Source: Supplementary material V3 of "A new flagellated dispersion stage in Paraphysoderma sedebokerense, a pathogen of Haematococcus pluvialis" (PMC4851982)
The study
The authors grow this blastocladialean fungus (strain PS1, from outdoor algal cultures in Portugal) in liquid culture with a clonal isolate of its host (H. pluvialis SCCAP K-0084), and repeatedly observe it under the microscope to revise its life cycle. The pathogen was already known to spread as amoeboid cells that encyst on host cells. The host is green and can make the carotenoid astaxanthin.

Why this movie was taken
It documents one type of amoeba, found in older, possibly stressed, infected cultures. The methods describe concentrating culture by centrifugation, mounting it on a slide and viewing it by differential interference contrast with a colour camera. No stain is mentioned for this movie, so colours should be natural. Single panel, time-lapse over 15 min, played at 25 frames per second; no clock or scale bar is visible in the first and last frames.

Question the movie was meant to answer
What shape do these amoebae have, and do they move or change during the observation, and how?

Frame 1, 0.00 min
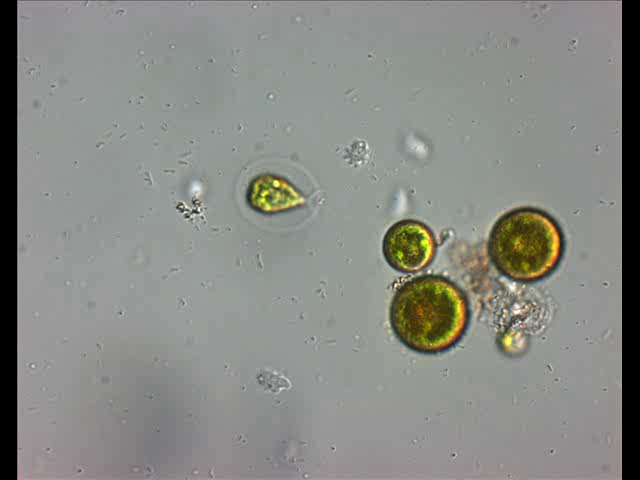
This is a small host–pathogen community in an ageing culture: the green alga *Haematococcus*, its blastocladialean parasite *Paraphysoderma*, and many rod-shaped bacteria. The parasite is known to spread as wall-less amoebae that encyst on an algal cell, penetrate its wall with a germ tube, feed on its contents and form a sporangium that releases new amoebae. An amoeba's shape depends on its actin cortex and pseudopodia, so time-lapse can show whether this older-culture type crawls, changes shape in place or stays inert.

The host is present in two states. A pear-shaped cell inside a wide, clear extracellular matrix has the form of a flagellate, though its flagella are not resolved. Three round, walled cells are non-motile; the two larger ones hold orange-brown material among the green, suggesting early astaxanthin accumulation under stress. A tiny stalked body on the smallest round cell could be a fungal cyst with its germ tube, but might be attached debris. The brownish material and colourless granular mass between the round cells are probably remains of a dead, possibly parasitised host, although the mass could include living fungus. The best amoeba candidates are two free, colourless granular bodies, one rounded and knobbly, the other elongated. A single frame cannot show whether either is alive or moving.

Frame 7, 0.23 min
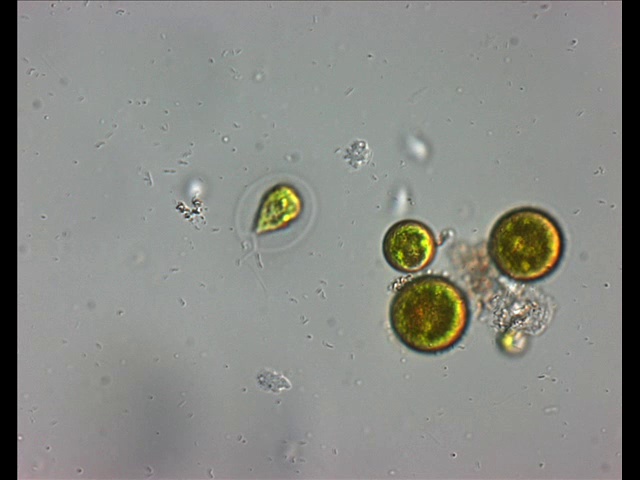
The *Haematococcus* flagellate is alive and motile, but it turns more than it travels. Its pointed anterior end swings clockwise through roughly 120° in 14 seconds, while the cell and its matrix shift by about a quarter of the matrix's diameter, toward the side the pointed end swings to. Fine threads now extend from that end beyond the matrix, so the flagella unresolved in my first note can be seen, at least in part. Dynein-driven flagellar beating probably supplies the torque; weak or unequal beating, or a flagellum briefly caught on the glass, could explain why so little of it becomes forward swimming. The swing appears in steps, though coarse time sampling prevents reading these as true pauses.

The walled, non-motile algal cells keep their places, as does the stalked body on the smallest. The two amoeba candidates also stay put. One of the small knobs on the upper one lengthens slightly, a first hint of a pseudopod, while the lower one shows no clear change; any actin-driven reshaping is barely visible in so short a time.

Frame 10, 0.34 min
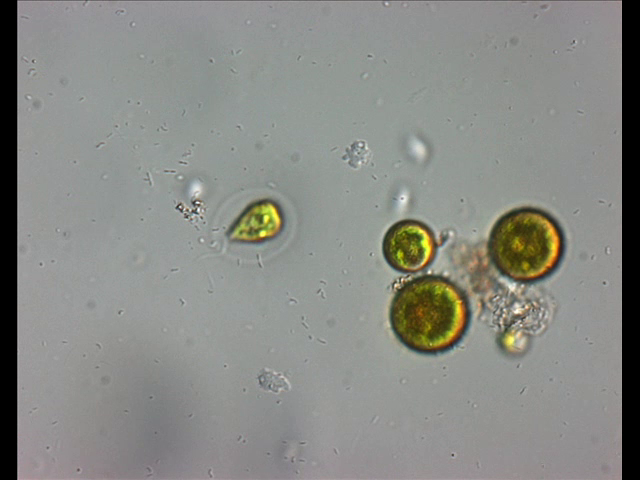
The *Haematococcus* flagellate keeps moving forward as it turns. It shifts with its matrix by about a third of the matrix's diameter, led by the pointed, flagella-bearing end, while turning roughly 15–20° further clockwise, so translation now outweighs rotation. Its flagella probably pull it forward with a breaststroke-like beat, as in related green algae, while uneven beating keeps it turning. This weakens the idea that a flagellum is stuck firmly to the glass, although temporary adhesion remains possible. The interval holds only one new image, so whether the movement was steady or sudden cannot be told. One short rod beside the flagella stays behind, so it was probably a bacterium.

The walled algae remain in place. The two amoeba candidates do not travel, but the upper one's edge changes: on the side facing the flagellate, small knobs merge or swell into broader lobes while the bacteria next to it stay sharp. This looks like pseudopodial activity rather than a focus shift, though one step is thin evidence. The lower one's outline differs only slightly.

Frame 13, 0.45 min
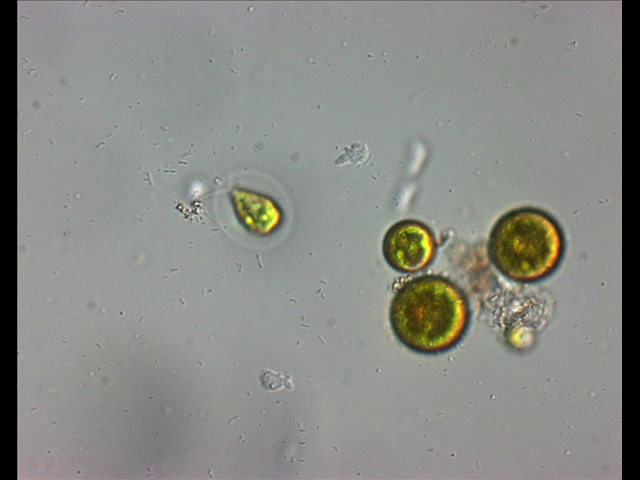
The two colourless granular bodies are living amoebae: both now change shape while staying roughly in place. The upper one pushes out a blunt, finger-like pseudopod, over half its body width long, on the side facing the flagellate, and the lower one forms a rounded lobe at one end. The bacteria and walled algae stay equally sharp, so a focus shift cannot explain the changes. Actin polymerisation or pressure-driven blebbing of the cortex could push out such lobes; without travel, this may be probing or weak adhesion rather than crawling.

The yellow-green globule beside the granular mass shifts slightly, and two out-of-focus bodies above the smallest round alga elongate. More amoebae may be active there, at other depths. Since all these separate bodies and the flagellate jump together, the real interval may be longer than the nominal seven seconds, and the speed of protrusion is uncertain.

The *Haematococcus* flagellate swings about 70° further clockwise with little forward progress. Two threads now diverge from its pointed end, supporting paired flagella; one reaches the nearby clump and may be touching it.

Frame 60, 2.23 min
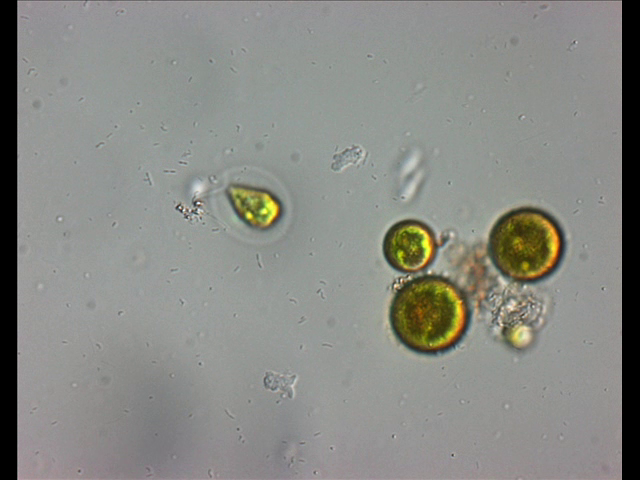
The two amoebae keep remodelling and now begin to shift their bodies, though each moves only about a tenth of its own length in 1.8 minutes. The upper one lengthens its finger-like pseudopod during the first 40 seconds. The finger then widens into the body, leaving a stout, oblong cell displaced slightly toward that side. Granular cytoplasm probably flows into the pseudopod as the rear cortex contracts, which would be slow lobose crawling. The lower amoeba turns its single rounded lobe into a squarer end, then draws out separate corners. Several competing protrusions may explain its small net movement.

The two out-of-focus bodies go from lying end to end to lying more side by side, supporting their being active cells, perhaps amoebae at another depth.

The *Haematococcus* flagellate has nearly stopped, turning only a few degrees back, with its flagella directed toward the clump. This makes flagellar adhesion more likely again, although beating may simply have ceased. The walled algae and stalked body do not change, so no new infection is visible.

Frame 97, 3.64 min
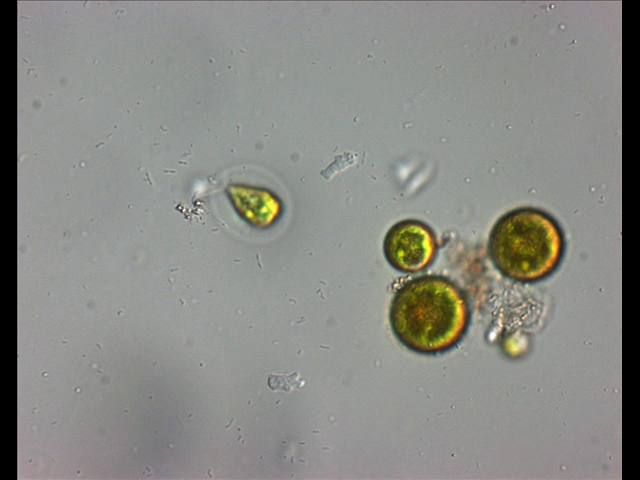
The upper amoeba is now crawling slowly: it moves roughly a quarter of its length toward the flagellate in 1.4 minutes, faster than before, leaving the bacteria at its rear in place. Its body narrows as the front extends, then the leading end becomes blunt again. This fits lobose crawling, with actin or cortical pressure advancing the front and rear contraction pushing cytoplasm after it. The direction could be chance; nothing here shows attraction to the host.

The lower amoeba withdraws its downward corner and builds small knobs at the end facing away from the flagellate, shifting that way by about a fifth of its length. The two out-of-focus bodies shorten and splay into a V, again suggesting active cells.

The granular mass now looks partly alive. Its texture rearranges, and after about 2.9 minutes a bright lobe grows out beside the yellow-green globule, which moves outward. Amoebae are probably pushing or carrying it, though passive drift is possible. The *Haematococcus* flagellate and walled algae stay still.

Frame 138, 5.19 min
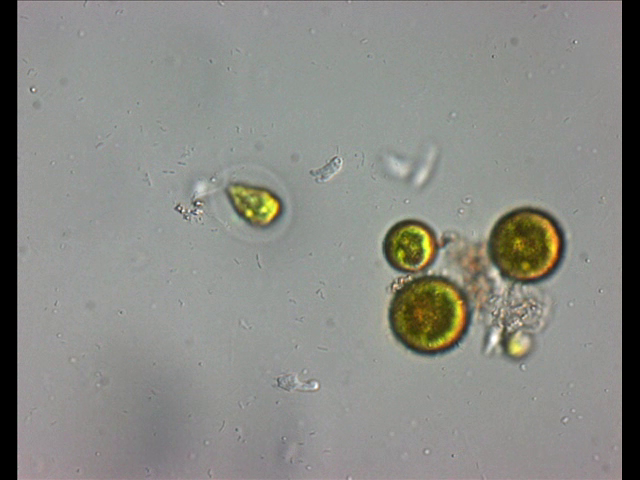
The two amoebae now show contrasting stages of lobose movement. The upper one keeps crawling toward the flagellate, by about another third of its length in 1.5 minutes, but its front divides: a notch appears by about 4.1 minutes, and from then on two short prongs lead side by side. Two protrusive fronts probably share the same cytoplasm, with neither yet dominant. Its rear withdraws more than its front advances, leaving a shorter, curved body and a wider gap to the bacteria behind, which points to rear contraction driving cytoplasm forward.

The lower amoeba replaces its small knobs with one dominant pseudopod. A narrow projection starts by about 4.2 minutes on the side away from the flagellate, lengthens to nearly half the cell's length, then ends in a smooth, rounded tip. The projection looks clearer than the granular body, so a hyaline front probably forms before the granules flow in. The two amoebae head in opposite directions, which argues against a shared attraction to the flagellate.

The two out-of-focus bodies spread further apart and lengthen. From about 4.4 minutes, a second bright lobe appears between the granular mass and the upper large walled alga, while the one by the globule elongates; probably more amoebae are active there. The algae show no visible change.

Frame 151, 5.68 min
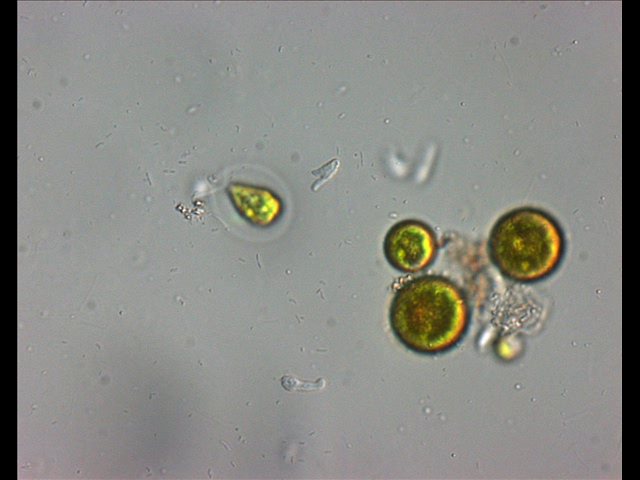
The upper amoeba resolves toward one of its two fronts, and the lower one streams its body into the pseudopod it built earlier. From about 5.3 minutes one of the upper cell's two existing prongs lengthens into a narrow, clear pseudopod, while the other stays short and broad; by 5.68 minutes a deep notch separates them. The growing prong points roughly toward the rounded posterior of the flagellate, the short one toward its pointed half, so both still face the alga. The two fronts are probably competing for actin or cytoplasm, and the longer one seems to be winning.

The lower amoeba becomes a slim dumbbell: its granular body narrows while its tip advances slightly, leaving a rounded knob at the rear. This supports the idea that cytoplasm follows a clear front, with rear contraction probably helping.

The yellow-green globule moves sideways by about half its diameter, toward the lower large walled alga, and the bright lobe beside it shifts the same way. The smooth lobe next to the upper large alga becomes more distinct. Coupled movement fits amoebae pushing or carrying the globule, but drift remains possible. The flagellate and walled algae stay still.

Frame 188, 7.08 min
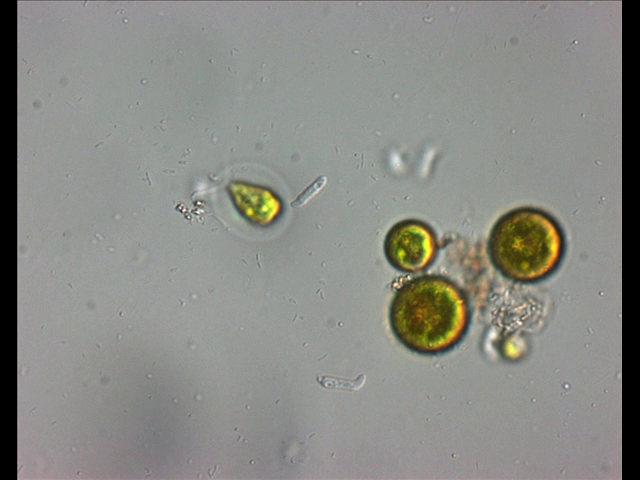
Both amoebae now crawl fast with a single dominant front. The upper one completes the choice between its two prongs: the short one shrinks to a bump and is resorbed by about 6.6 minutes, while the longer pseudopod becomes the leading end of a smooth rod. The cell advances about half its length, and its tip reaches the edge of the flagellate's matrix. Competition between fronts therefore ended in continued approach, but neither attraction nor attachment is shown. A round, clear inclusion, probably a vacuole, sits in the rear of the rod and moves forward with the cytoplasm.

The lower amoeba absorbs its rear knob by about 6.3 minutes, streams into a straight cylinder and travels roughly four-fifths of its length, its fastest run yet. Its clear tip then bends toward the walled algae, perhaps beginning a turn. Such limax-like (slug-shaped) crawling probably combines actin-supported frontal protrusion with rear contraction.

The globule moves back by about a quarter of its diameter, while the lobe beside it curls toward it. This reversal argues against steady drift and favours local cell activity. The algae stay still.

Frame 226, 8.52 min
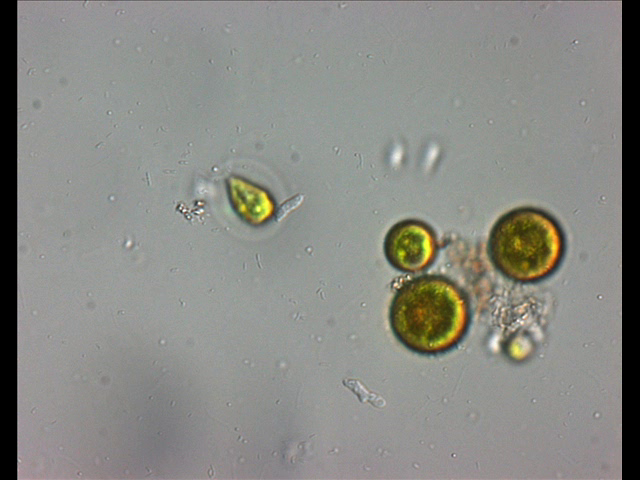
The upper amoeba has reached the *Haematococcus* flagellate, the closest host–parasite encounter so far. By about 7.6 minutes it narrows its front into a thin pseudopod that crosses the matrix outline and meets the rounded posterior of the alga. The rear then follows, carrying the amoeba about half its length further. It may be squeezing through the gel-like matrix, but could also be passing above or below it. From about 8.3 minutes the algal cell shifts and turns slightly away from the amoeba. Pushing or weak flagellar beating could explain this. The amoeba has neither rounded up nor formed a cyst, so infection is not shown.

The lower amoeba abandons its bend toward the walled algae. It first splits its front, then becomes a knobbly, multi-lobed body, and from about 8.0 minutes commits to a pseudopod angled away from them. Its body straightens behind this new front by 8.5 minutes, so steering here occurs by replacing one front with another.

The walled algae remain unchanged.

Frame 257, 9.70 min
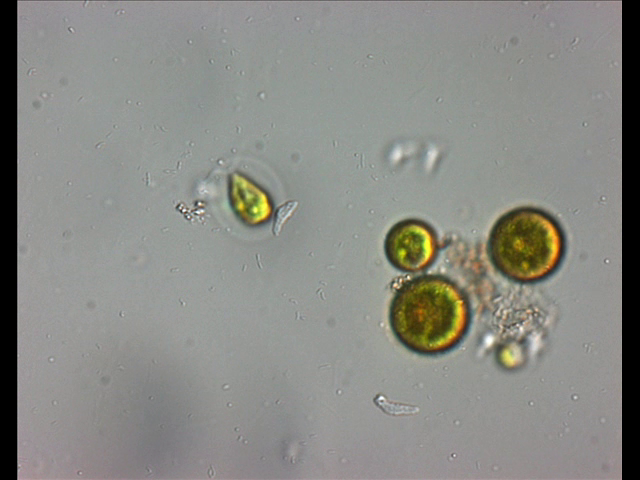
The upper amoeba does not settle on the *Haematococcus* flagellate but slides past it. Its front broadens and turns along the rounded posterior of the alga instead of pressing inward, and the whole body swings about 15° and advances roughly a third of its length, ending as a crescent beside the host. The alga turns a few degrees but stays intact. The contact may have been incidental or a brief probe; nothing shows lasting adhesion, encystment or entry.

The lower amoeba smooths its knobbly outline into a straight rod by 8.9 minutes, then curves its front back toward the side of the walled algae, travelling about two-thirds of its length. The front bends without branching, so replacing one front with another is not its only way of steering; actin growth may be biased to one side of the tip. Its rounded rear holds a small bright spot, possibly a vacuole.

Late in the interval, the globule shifts outward by about half its diameter as its flanking lobes lengthen, and the two out-of-focus bodies change outline, consistent with more active amoebae.

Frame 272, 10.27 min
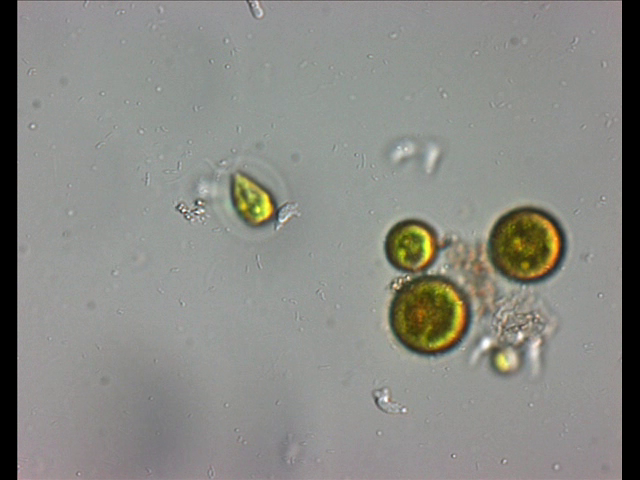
The crawling amoebae are now repolarising, and a third probable amoeba enters the field. On the host flagellate, the amoeba does not continue its slide: its crescent shortens and breaks into angular prongs on the side away from the alga, while one side still touches or overlaps the host's posterior. Competing pseudopods probably stall it there. It remains irregular rather than rounded, so encystment is not indicated.

The lower amoeba withdraws its tapered end and shortens by about a quarter, while the end with the bright spot bends toward the walled algae and grows knobs. Either its polarity has reversed, or I wrongly called that end the rear.

From about 10.1 minutes, a smooth, colourless rod advances into view beyond the flagellate. Its blunt tip suggests a limax-like amoeba, although drift is possible.

The globule moves about a quarter of its diameter as both flanking lobes lengthen, further supporting active cells there. The walled algae remain unchanged.

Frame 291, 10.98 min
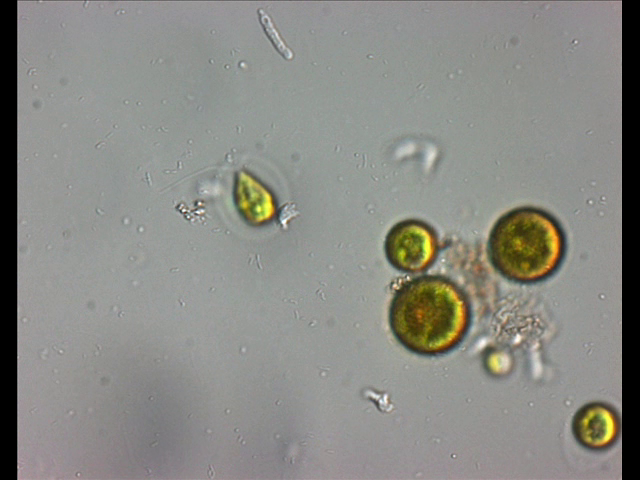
The third amoeba is now clearly crawling, which rules out the drift I left open. It enters fully as a slim, granular rod with a rounded front, advancing about nine-tenths of its length in 43 seconds while nearby bacteria stay put. One sustained front, probably fed by steady cytoplasmic streaming, would explain this straight, limax-like run.

The lower amoeba confirms reversed polarity: from about 10.5 minutes its knobbed end sends out a new narrow pseudopod, while the former leading end shortens and gathers into a pronged rear. The new pseudopod is blurred while the rear stays sharp, so the cell is probably reaching out of the plane of the glass. The amoeba beside the flagellate becomes more compact and angular without leaving or rounding up, so it still shows no encystment.

A round green alga with a faint clear matrix enters at about 10.9 minutes and moves roughly 1.5 diameters in seven seconds. It is probably another swimming flagellate, seen end-on.

The original flagellate turns slightly, and one long flagellum now stretches past the clump, weakening the idea that it is stuck there. The two out-of-focus bodies form a joined arch, through contact or overlap.

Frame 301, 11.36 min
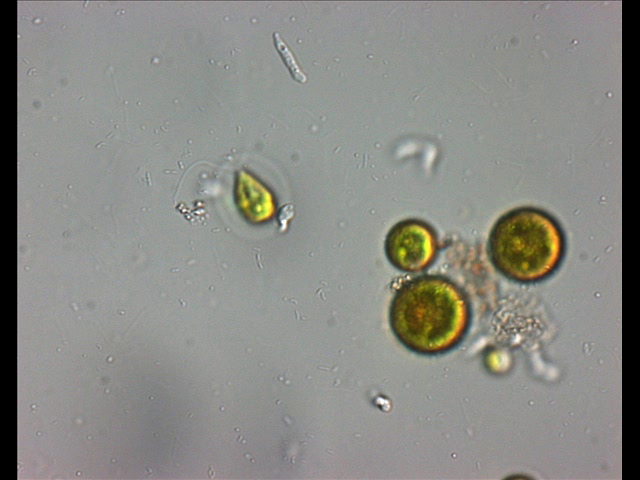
The amoebae now differ sharply in polarity. The third keeps one stable front, crawling another half body length in 23 seconds at about its earlier pace. Its rear has narrowed to a taper, as expected if cortical contraction drives cytoplasm forward.

The lower amoeba abandons its reversed run: the narrow pseudopod and elongated body last until about 11.3 minutes, then collapse within seconds into a compact body with a short point. Abrupt contraction could explain this, but its outline shrinks so much that part of the cell has probably also risen out of focus. One compact moment does not establish encystment.

Beside the host flagellate, the other amoeba smooths its prongs into a rounded body with a narrow projection, still without entering. The lobe near the globule bends outward into a foot-shaped tip, reinforcing that it is an amoeba.

The host's long flagellum curves back to the clump, so renewed contact is possible. The second green alga moves over two diameters and almost leaves view while bacteria hold position, supporting swimming. The walled algae remain unchanged.

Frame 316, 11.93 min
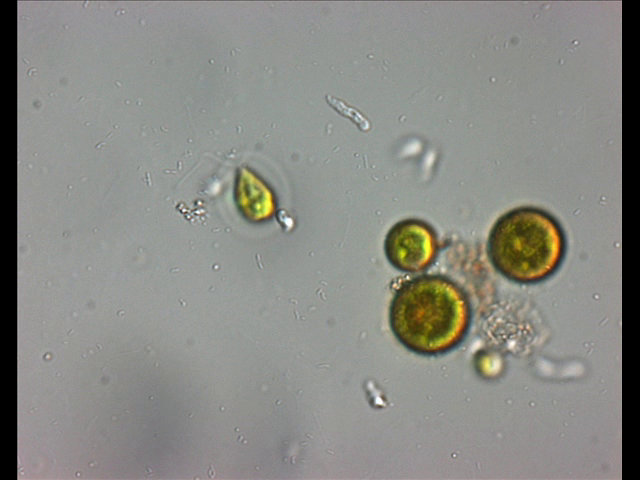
The third amoeba keeps one front and travels about 1.4 body lengths in 34 seconds, curving toward the out-of-focus bodies; bacteria stay put, so flow is unlikely. It speeds up modestly through most of the interval, which faster cytoplasmic streaming or firmer grip could explain. Its large last step coincides with sudden changes in the other amoebae, so a longer gap between images is likelier there than a burst of speed.

The lower amoeba's collapse was reversible. By 11.67 minutes it shows a narrow pseudopod, by 11.82 it becomes a longer body with a forked front, then it shortens again into a knobbly form. This rules out encystment at that moment. The extending parts are blurred, so the cell may be swinging in and out of the focal plane as well as extending and contracting. Similarly, the amoeba beside the flagellate lengthens its projection away from the host, then retracts it into a rounded body still joined to, or overlapping, the alga's posterior. Entry is not visible.

Near the globule, the foot-shaped lobe straightens and appears to leave the granular mass, strengthening its identity as a separate amoeba. The joined arch splits into two bodies, so it was contact or overlap. The host's flagellum keeps changing shape, arguing against firm sticking. The walled algae remain unchanged.

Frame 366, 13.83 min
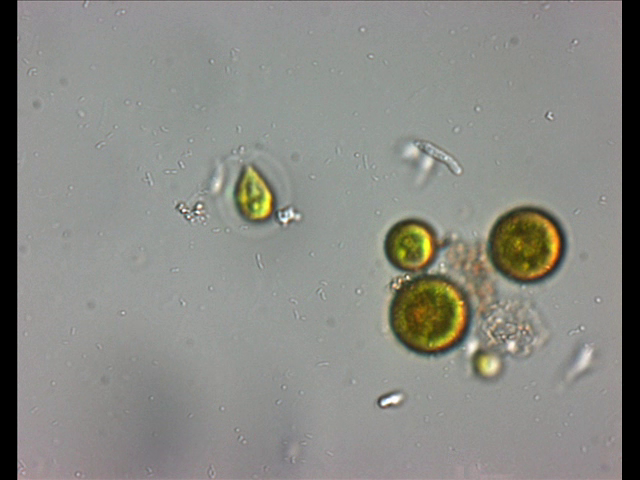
The third amoeba holds its single-front polarity, but slows: it covers nearly two body lengths in 1.9 minutes. It reaches the two out-of-focus bodies by about 12.6 minutes and crosses them while staying sharp, so it probably passes at another depth; its front then bends toward the walled algae without branching.

The lower amoeba stays nearly in place and alternates between short rods and compact, bright knobs, at about 12.6 and again at 13.1 minutes. Between these, blurred projections reach out on one side and then, by about 13.6 minutes, on the opposite side. It may be anchored at one end and waving the rest out of the focal plane, so the knobs could be a foreshortened rod rather than a truly rounded cell. Either way it re-extends each time, so it is not encysting.

The amoeba beside the flagellate retracts one projection and forms several short prongs, still probing without visible entry. The one that left the granular mass draws in a tapering tail and swings farther away, confirming independent crawling. A blurred body near the host's flagella lengthens, possibly a further amoeba. The walled algae remain unchanged.

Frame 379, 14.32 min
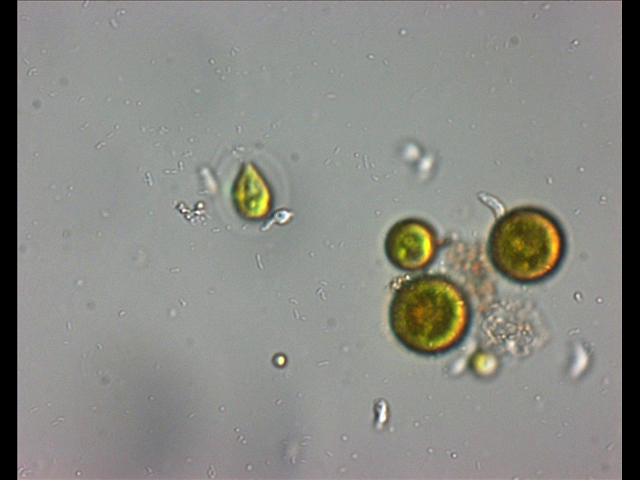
The third amoeba leaves the two out-of-focus bodies and reaches the upper large walled alga. It advances about half a body length in 20 seconds, then almost another length in the last step of about seven. Nearly every motile body jumps in that final step, so a recording gap may exaggerate its speed. The front is hidden at the alga's edge and the remaining body is curved; it may be touching the wall or passing at another depth, and no cyst is visible.

The lower amoeba again appears as a round, bright spot at 14.24 minutes, but a blurred arm curls around it, so it is probably a rod standing on end toward the viewer rather than a rounded cell. It then lies down again at a steep angle to its former axis, as a cell held at one end could do. Beside the flagellate, the other amoeba replaces its prongs with a teardrop body and a thin pseudopod along the host's posterior, still without visible entry.

The two out-of-focus bodies round up, the body near the flagella shortens and moves outward, and the lobe beside the globule extends away from it, consistent with more amoebae. A small, round, yellowish body also appears, but its swimming or drift is unresolved.

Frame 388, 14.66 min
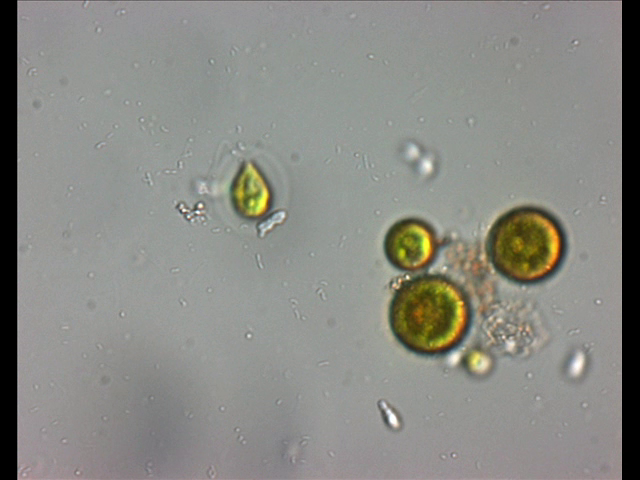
The amoebae keep rebuilding their polarity, and the third one's contact with the walled alga looks like passage, not infection. It slides further along the upper large alga, shortens to a stub, then disappears behind its outline. It is probably crawling above or below the cell; no cyst shows at the edge, but hidden attachment cannot be excluded.

The lower amoeba turns by building a new front. It first knobs at one end, by 14.55 minutes extends a pseudopod nearly at right angles, then straightens into a tapered rod, probably as cytoplasm fills that pseudopod. The amoeba beside the flagellate holds its teardrop shape, then draws its thin pseudopod into a broad, angular body against the host's posterior, still outside it. The detached amoeba and the lobe by the globule shorten too. Many changes again fall in the last step, so a recording gap may exaggerate their speed.

The small yellowish body shifts several diameters, then disappears. Another small particle moves the same way, so local flow now seems likelier than swimming.

